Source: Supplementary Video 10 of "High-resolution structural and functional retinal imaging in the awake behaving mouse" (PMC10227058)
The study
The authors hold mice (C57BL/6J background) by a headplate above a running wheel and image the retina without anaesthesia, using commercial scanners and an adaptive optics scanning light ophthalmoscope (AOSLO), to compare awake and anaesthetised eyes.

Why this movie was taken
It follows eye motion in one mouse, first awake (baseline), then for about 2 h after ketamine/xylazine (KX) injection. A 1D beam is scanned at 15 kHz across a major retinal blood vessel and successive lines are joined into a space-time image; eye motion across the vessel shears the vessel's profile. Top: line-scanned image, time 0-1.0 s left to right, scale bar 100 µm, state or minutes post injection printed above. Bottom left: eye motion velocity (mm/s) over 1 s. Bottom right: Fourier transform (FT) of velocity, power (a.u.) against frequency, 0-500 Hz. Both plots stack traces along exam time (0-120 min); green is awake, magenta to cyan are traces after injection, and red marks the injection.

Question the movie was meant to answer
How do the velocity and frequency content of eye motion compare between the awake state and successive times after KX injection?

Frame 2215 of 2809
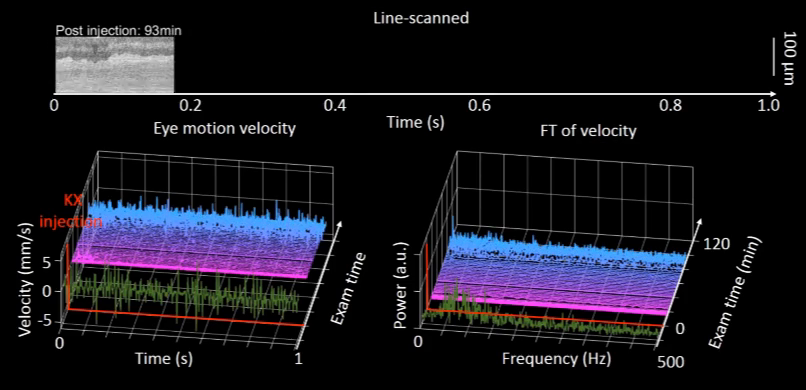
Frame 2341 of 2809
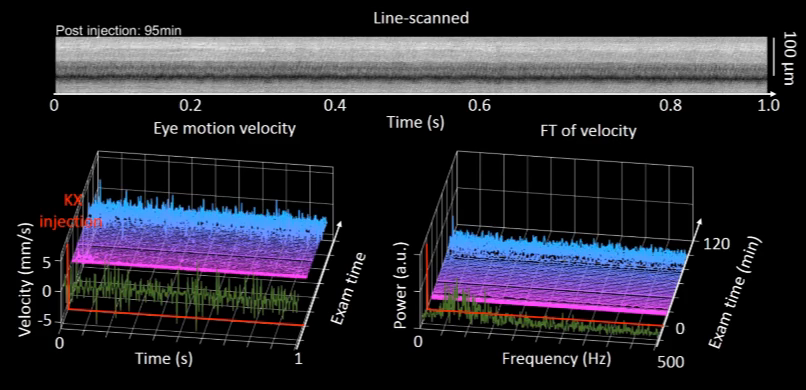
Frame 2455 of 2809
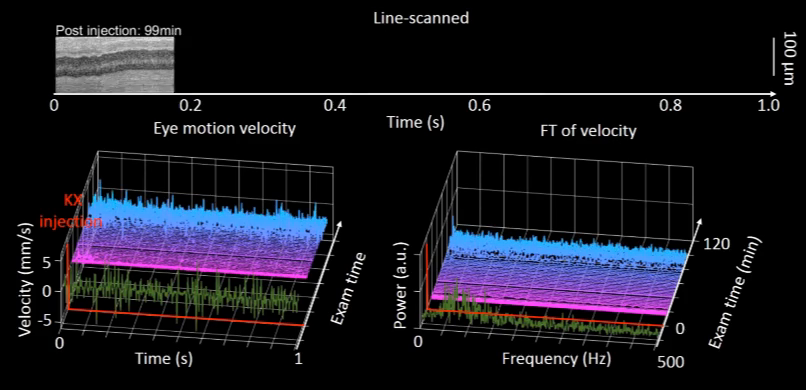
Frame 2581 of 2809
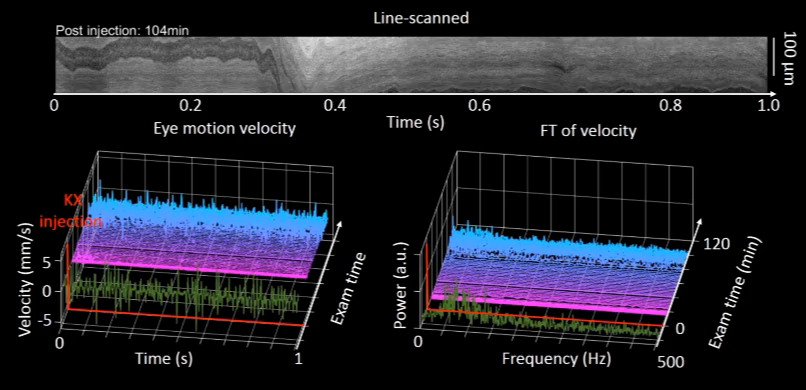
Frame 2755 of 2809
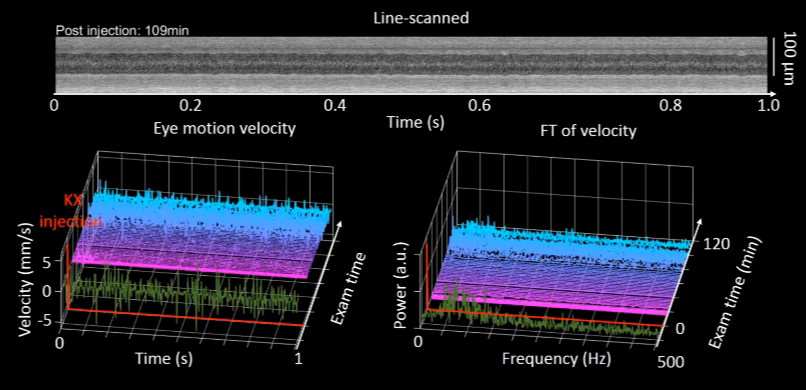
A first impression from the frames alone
Emerging eye motion alternates between near-stillness and strong activity, including two opposite recordings labelled 95 min. Seen: the eye moves at 93-94 min, is almost still in the first 95 min recording, surges late in the second 95 min recording and at 98 min, ripples at 99 min, is almost still at 100 min, sweeps more than 100 µm at 104 min, moves at 106-108 min and is quiet again at 109 min. The 98 min recording contains the switch itself: small ripples for about two-thirds of a second, then swings of about 35-45 µm. A smooth decline of drug effect would predict gradual growth. Inference: brainstem or forebrain arousal may switch between discrete states during emergence, so that one-second samples catch either state. Selective saving of clips by the operator, or an unreported top-up dose, could mimic this.

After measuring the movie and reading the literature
Waking mouse eye briefly falls quiet again
As one mouse came round from ketamine/xylazine, most one-second recordings showed the eye moving but two (perhaps three) of the last eleven showed it much quieter, though not quite as still as under deep anaesthesia; the paper's own graph already plots such low points.

First, what could not be tested. The movie holds separate one-second samples from one mouse, without EEG, pupil, muscle or dosing records, so the cause is untested. The one available test for two states, a mixture fit, came out against them.

After ketamine/xylazine the eye barely moves for over an hour, then starts at about 75-80 min. The reader noticed that between 93 and 109 min quiet and moving recordings alternate. Tracking the vessel bears out most of this: 3 of 11 images are quiet. Velocity falls from 0.20 mm/s at 94 min to 0.10 in the first 95 min clip, is 0.19 in the second, rises at 98-99 min and falls to 0.10 at 100 min. Two of 11 clips begin calm and start swinging after about 0.7 s, sharply at 98 min and more softly at 95 min.

Two corrections matter. The quiet clips are not fully back at deep anaesthesia: they move 1.4-2.5 times as fast and lie between the 75 and 77 min levels, although short windows overlap with deep ones. None of 9 awake recordings becomes this quiet. And the 109 min case is doubtful: its image is quiet but its velocity trace is as ragged as active ones, so undisputed quiet clips number 2 of 11. The plots also add no trace for 5 of 19 recordings, including the largest swings.

The simplest account is that eye movement returns in bouts over a weak tremor, as twitching and whisking do; the paper notes twitching from 80 min. Some results speak against this. Without the quiet clips velocity tends to rise with time (rho 0.46, p 0.074), so gradual return plus a few odd clips remains possible. Both undisputed quiet clips show a different vessel profile, and motion along the vessel is invisible, so aim is a real confound. A two-state arousal switch is possible but unsupported: one mode is preferred per recording, and two components do worse than one for windows. Ketamine/xylazine rats at a surgical plane did not alternate, although abrupt switching is known under isoflurane. A top-up dose is unlikely but unchecked.

The paper already plots the main fact: Fig. 8a shows two low points, one paired in time with an active recording, and one high point, while the text describes a gradual return. What remains is undiscussed scatter in one animal: real, modest and mostly expected. Continuous recording with EEG or EMG in several mice would decide.

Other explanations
1. Discrete arousal states switching during emergence, about 15%. For: one abrupt onset (98 min); quiet clips alike at 0.096-0.099 mm/s; a three-component fit of 0.1 s windows beats one (BIC 312 against 349). Against: two components do worse than one (363.6 against 348.9); per recording, one mode is preferred (BIC 34.1 against 37.9 and 41.4, n = 19); windows are serially dependent; 23 of 190 windows lie between 0.125 and 0.175; moving clips contain quiet-level windows (93 and 99 min, 0.10). No EEG.

2. Aim or vessel geometry, 10-15%, not excluded: the first 95 and 100 min clips, the 2 undisputed quiet ones, show a different vessel profile (one heavy dark edge, wide at 100 min), so another crossing or beam angle may have been used and motion along the vessel missed. Against: fast residual motion is still detected, and the 109 min profile is normal yet quiet.

3. Top-up dose, about 5%: the passages read mention only one ketamine/xylazine injection. Movement is back by the same labelled minute after the first 95 min clip and within 4 min after 100 min. No dosing log to check.

4. Mismatched clips or selective saving: the 109 min image disagrees with its trace, and Fig. 8a times run up to about 10 min later than movie labels. Plausible for 109 min; cannot explain the within-clip onsets.

5. Tracker noise: rejected for 95 and 100 min by split-profile agreement (r 0.83-0.87); weaker for 109 min (0.56).

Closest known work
PMC10227058 (source, opened): nearest; same data. Fig. 8a already plots the scatter and low points, unremarked. What is left: within-clip onsets in 2 of 11 clips, residual motion in quiet clips, the 109 min mismatch and 5 missing traces.

PMC9732829 (opened in part): nearest in idea; LFP in rats under constant isoflurane switches abruptly between states, and its introduction cites the same in recovery (Hudson 2014; PMC4078822 not openly readable). Differs in signal, drug and species.

PMC8998244 (opened in part): ketamine/xylazine rats showed no cyclical alternation at a surgical plane; urethane and chloral hydrate did. Speaks mildly against state switching, but emergence was not studied.

PMC6205597 (opened in part): order of first whisking, limb movement and righting after K/X in mice; no eye motion in the passages read.

PMC10471653 (opened in part): review; human ocular microtremor frequency falls at loss of consciousness. Same tremor-depth link; no alternation in emergence in the passages read.

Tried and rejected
- Reused clips: none found.
- Frozen or noise-only quiet clips: rejected for 95 and 100 min; less firmly for 109 min.
- Two modes: not supported across recordings or windows; only a three-component window fit improved BIC.
- Reading quiet-clip velocity from the plots: the first 95 and 100 min traces are mostly hidden behind earlier ones.
- Point-by-point match to Fig. 8a: only partial; time axes differ and the figure has extra points.
- Checks gave no usable output.
- Not run: vessel angle per clip, since the movie shows no 2D image for any clip; continuous dwell times, since only 1 s samples exist.

